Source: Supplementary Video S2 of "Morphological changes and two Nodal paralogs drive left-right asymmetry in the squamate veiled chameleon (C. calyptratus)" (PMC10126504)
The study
The authors examine gastrulation and left-right patterning in veiled chameleon (Chamaeleo calyptratus) embryos, using gene expression, electron microscopy and live imaging. These embryos have no primitive streak or distinct node; they gastrulate through a blastopore.

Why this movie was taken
It is the earliest of three overlapping timelapses, covering about stage 7+ to stage 9. No treatment is stated beyond dissection, culture and dye. Nuclei are stained with the vital DNA dye 5-SiR-Hoechst (white). Upper panel: confocal projection in ventral view, anterior-posterior axis vertical (anterior probably up, and the embryo's left probably on the viewer's right). Lower panel: transverse optical section, about 40 µm thick, from the region marked by the yellow rectangle. Planes 10 µm apart, one stack every 20 min at 30°C; printed clock 0:00 to 45:40 (h:min). Scale bar 150 µm. Drift and brightness changes from dye uptake were corrected.

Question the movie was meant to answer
How do cells and tissues move and change shape over this period, and do the left and right sides behave alike or differently?

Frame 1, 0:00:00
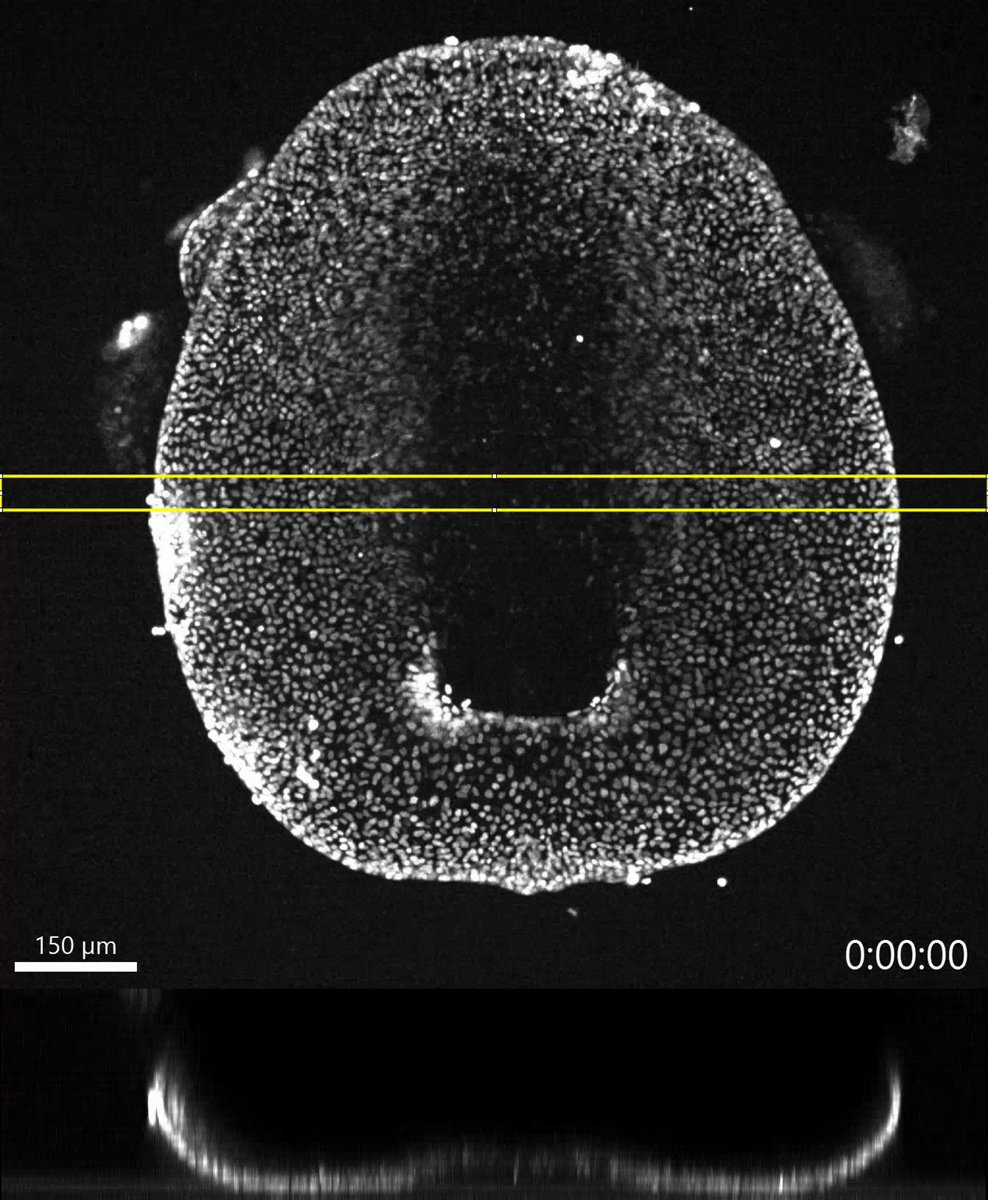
This is a chameleon embryo late in gastrulation. Instead of a primitive streak, epiblast cells turn inward through a blastopore, an opening through the embryo that contributes mesoderm and endoderm. In reptiles generally, the internalised chordal tissue comes to line the ventral midline, flanked by endoderm and mesoderm. In many vertebrates, motile cilia in a pit or node near the midline drive a leftward flow that biases Nodal signalling to the left, but chick and pig rely on other mechanisms, such as asymmetric cell movements in chick. Without a distinct node here, the film asks whether tissue movement itself differs between sides. The DNA dye marks every nucleus, so it reports position, density and tissue shape, not cell identity or gene activity.

At the start, a continuous cell sheet flanks the midline and closes behind it in a U-shaped rim, probably the posterior lip of the blastopore's ventral opening. The midline roof arches dorsally in the transverse section, farther from the lens, so its dimness reflects depth as well as possible differences in tissue. The two flanks are broadly symmetric. Bright nuclei crowd both corners of the rim, more on the probable right, but one frame cannot separate a real asymmetry from uneven staining or tilt.

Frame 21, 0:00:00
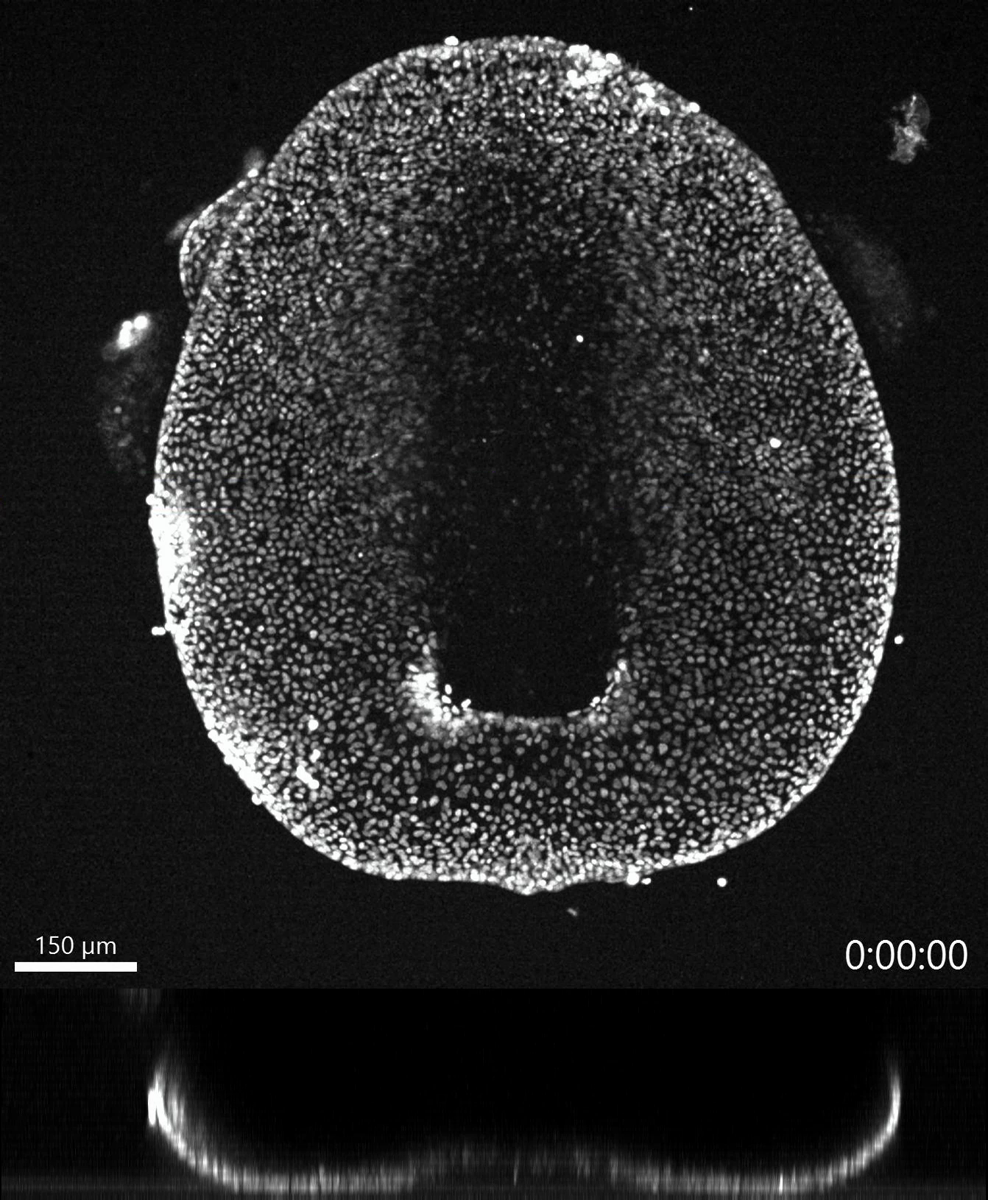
The embryo has not aged over this interval: the clock stays at 0:00:00 and every nucleus keeps its place, so this is the same first stack held on screen. The stillness says nothing about how fast the cells move, and the uneven crowding at the two corners of the rim is not tested any further.

With the sampling outline gone, the tissue at the sectioned level is easier to read. Scattered dim nuclei span the midline between the flanks, matching the thin, continuous arch in the transverse section, so cells roof the midline here. Just in front of the posterior rim almost no nuclei are visible. That gap is probably the blastopore's opening or a steep recess leading into it, though cells lying too deep to be detected would look the same. The flanks grade into the midline at similar positions on both sides, giving a nearly symmetric baseline for later movement.

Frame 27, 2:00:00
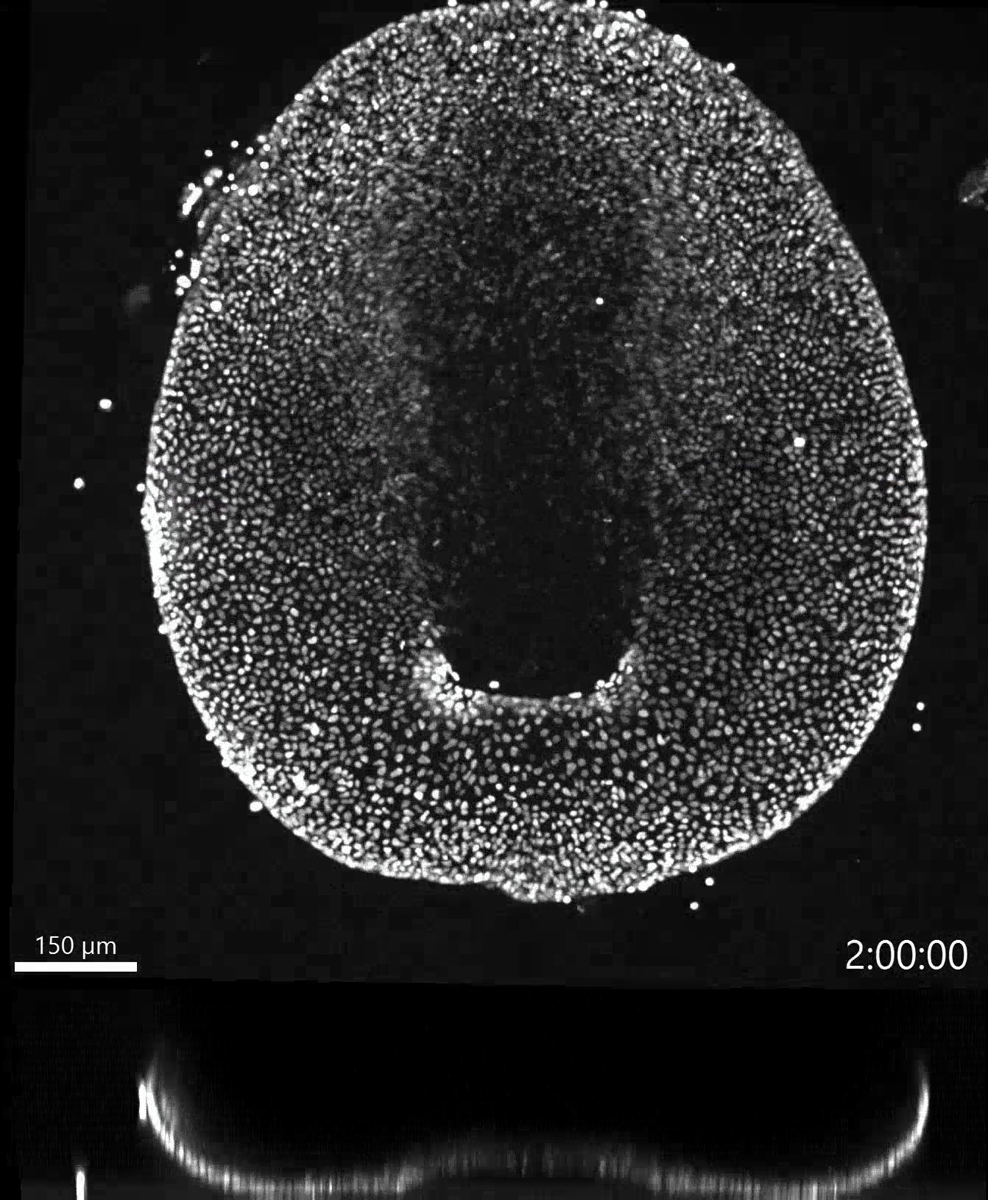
The embryo's ventral tissue is already flowing in a mirror-image pattern: midline nuclei stream forward while both outer flanks move outward and backward, at roughly 20 µm/h relative to the midline. This resembles the paired, counter-rotating 'polonaise' flow of chick gastrulation (PMC11087055), although the layer moving here is not identified.

The explant also spreads as a coherent sheet, gaining about 5% in width, nearly all of it within the first 80 minutes. Such an early pulse fits relaxation after dissection at least as well as growth. The transverse section keeps its midline arch between two lower flanks, so no side-specific folding has begun.

The tissue behind the blastopore rim lengthens by about 12% as the rim moves forward relative to the posterior margin, by extension of the lip or local flattening. The opening stays about as wide, so it is not yet closing from the sides.

The rim corner on the probable right remains denser than its partner, without differing visibly in movement. More midline nuclei become detectable, probably through dye uptake. Along the anterior right margin, a bulge breaks into small, round bright bodies, probably dying cells shed after dissection.

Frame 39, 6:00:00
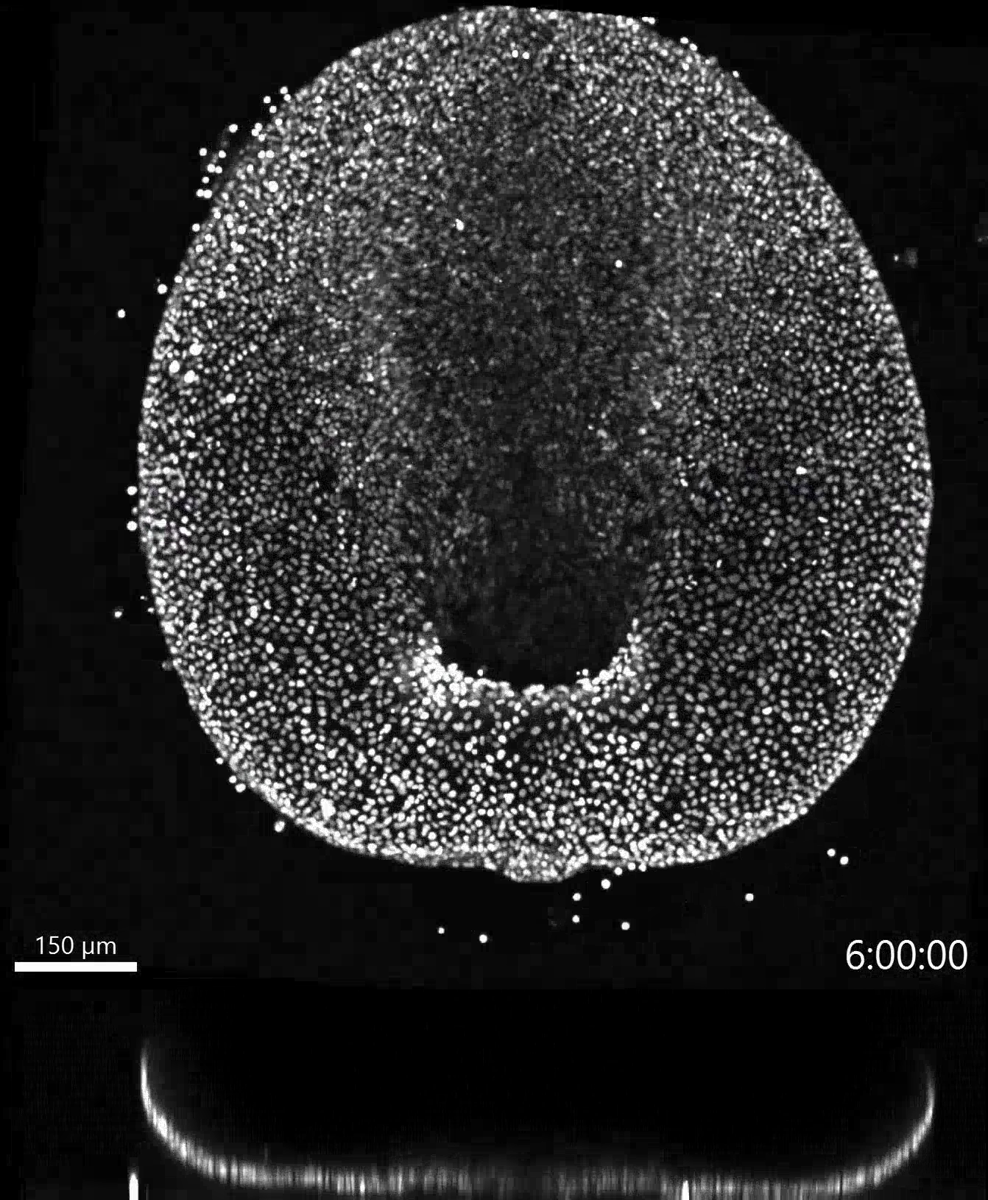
Two mirror-image vortices dominate the embryo: midline tissue streams forward from the blastopore, anterior tissue turns outward, and both outer flanks sweep backward. The midline runs forward about 23 µm/h relative to the outer flanks, and the flanks spread outward at about 10 µm/h, so tissue is not yet converging on the opening. After allowing for a slow turning of the whole explant, matching left and right regions agree within about 2 µm/h. In chick, the comparable flow becomes faster on the right after about 6 h (PMC11831138); no such dominance appears here.

Meanwhile the midline roof descends ventrally until it is nearly level with the flanks, equally on both sides. As it descends, its nuclei become readable almost back to the rim, too fully for dye uptake alone, leaving a dark recess just ahead of the rim, probably where the blastopore dips dorsally. The roof may be remodelling as cells stream through it, or the explant may be settling in culture; nuclei cannot decide between them.

Cells become more crowded along the rim's formerly sparse central edge, joining the two corner clusters into a curved band. The corner on the probable right still looks denser, though staining or tilt could explain it. The tissue behind the rim does not lengthen further.

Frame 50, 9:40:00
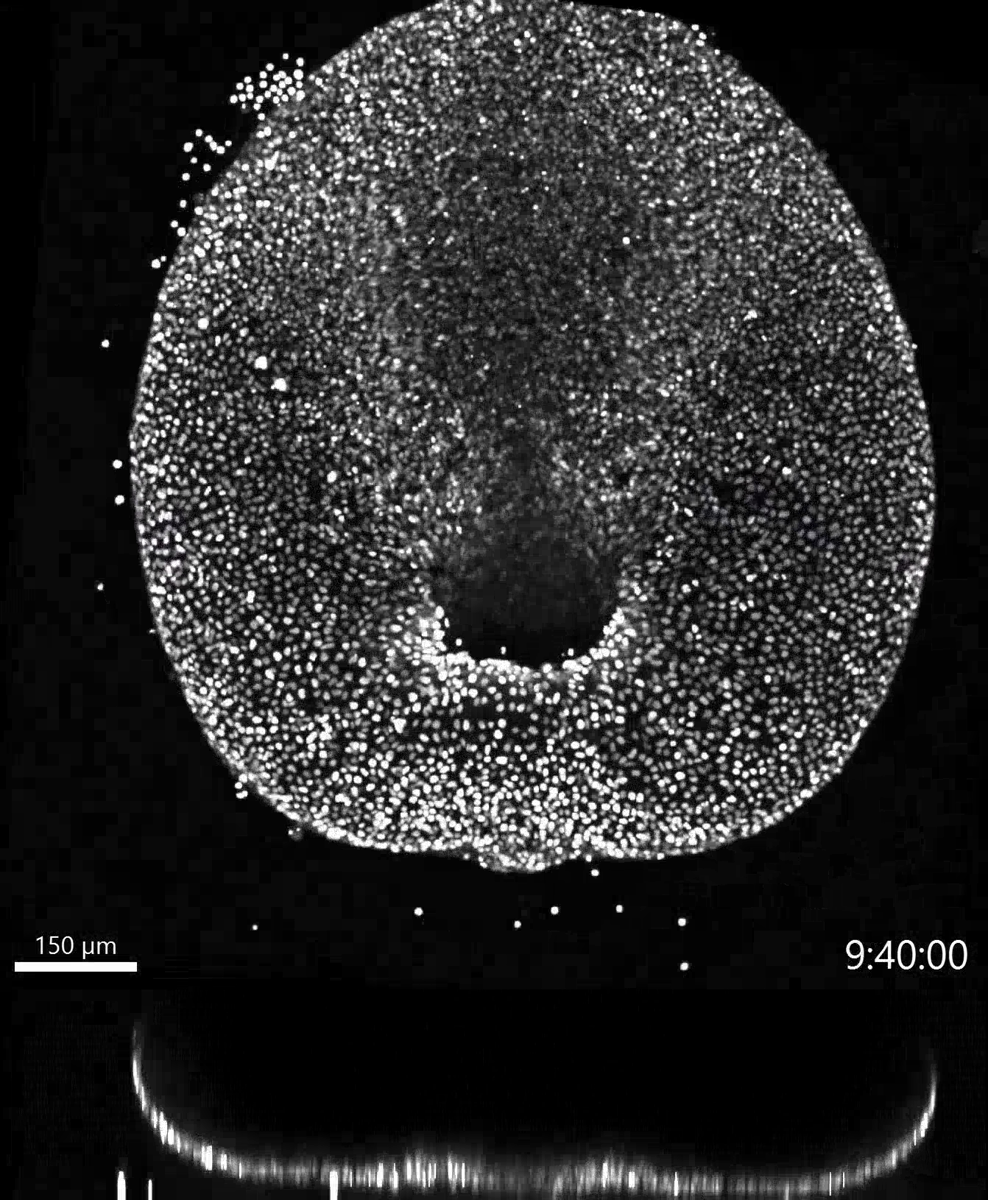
The blastopore is now narrowing: its ventral opening loses roughly 12% of its width while the explant hardly changes width, so this is local remodelling. Just outside both lips, cells now move medially, reversing their earlier outward spread. Farther out, the paired vortices continue: midline tissue runs forward nearly 20 µm/h relative to the outer flanks, carrying the roof ahead of the recess into a wedge. The rim advances by about 25 µm. Elongated nuclei beside the recess point toward it, which fits this medial movement, although tilt on a sloping wall would add to the pattern.

In the transverse section, two thicker bands emerge on either side of the midline, leaving it slightly more ventral between them. Converging cells, probably including paraxial mesoderm, could build these bands. The section plane is fixed while the rim advances toward it, so the bands may instead be the recess's crowded front walls coming into the plane.

Both sides participate. The probable left edge moves more in the frame, but the whole explant is turning slowly in the same sense, and the mirror-image flows themselves match.

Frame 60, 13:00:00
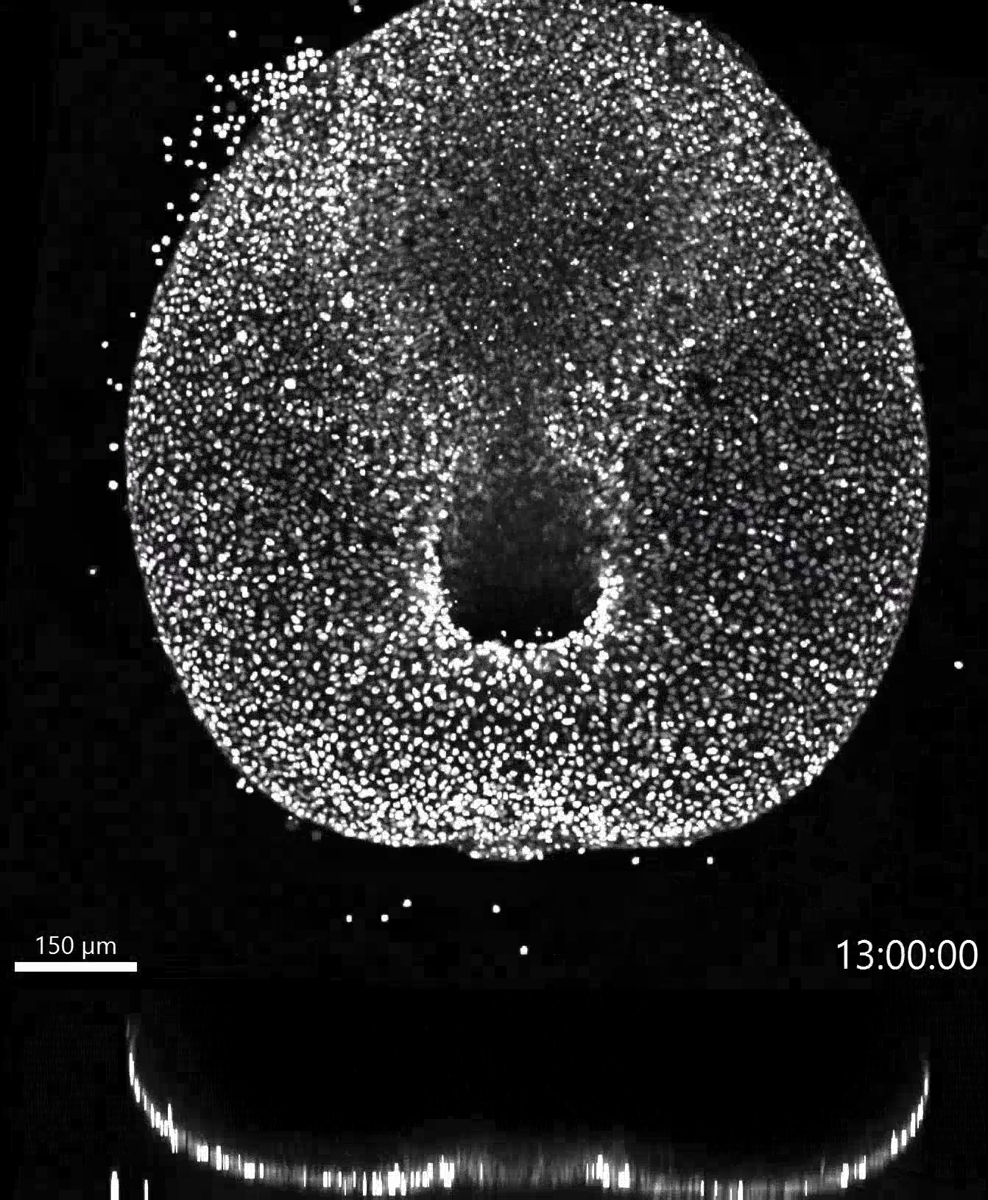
The blastopore keeps closing from the sides, now because both flanks are converging on it. Its ventral opening loses another 7–10% of its width at constant explant width, and on both sides cells near the lips move medially at about 4–5 µm/h. The lip edges themselves move less than these cells, so cells must be packing, stacking or turning inward there, and crowded nuclei now extend forward along sharper lateral walls. The posterior lip advances by about 30 µm, rounding the broad U.

Ahead of the opening, midline tissue streams forward fastest next to the recess, at about 15 µm/h, so the strip is being fed and stretched from the blastopore end. This fits internalised cells leaving the anterior wall, although entry into the opening is out of sight.

In the transverse section, the paramidline bands sharpen into ridges around a shallow dorsal arch. The fixed plane now cuts the front of the recess, so these probably show its crowded walls and roof. The arch's height above the flanks is little more than one optical plane, too little to show active bending.

Both walls move medially. The probable left edge moves slightly more, as the explant's slow turning would produce.

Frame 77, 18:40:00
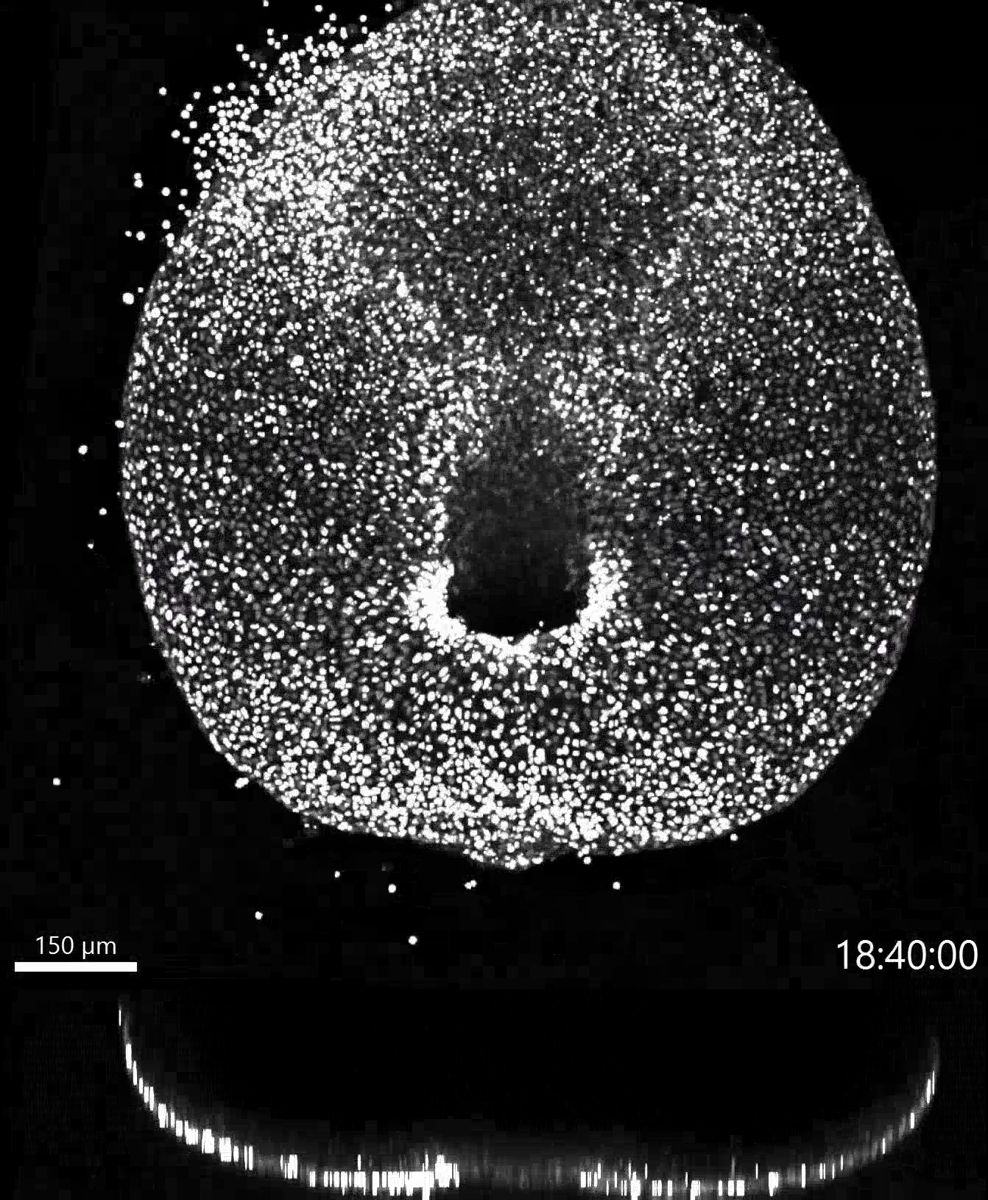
The blastopore is still closing, but slowly: its ventral opening loses only about 5% of its width in nearly six hours, while the explant widens by about 1%. On both sides, cells near the lips move medially at about 4 µm/h while the lip edges move about 1–2 µm/h or less. Cells therefore accumulate at the lips or turn inward over them, and both corners become dense lobes; rising brightness probably exaggerates their size. The posterior lip has almost stopped advancing, and cells behind it move slightly backward, away from the opening, so they are not feeding into it.

Midline tissue continues to stream forward at about 9 µm/h, with the outer flanks still drifting backward symmetrically. The forward stream passes a broad, dim anterior field that is now bordered by two oblique denser bands.

In the transverse section, the ridges broaden and the arch becomes less distinct, mainly because the flanks rise around it rather than because the midline drops.

The probable left inner edge again moves slightly more, as the explant's slow turning predicts, while the probable right lobe stays brighter. Heavy shedding of probably dying cells along the anterior right margin makes brightness there a poor guide to patterning.

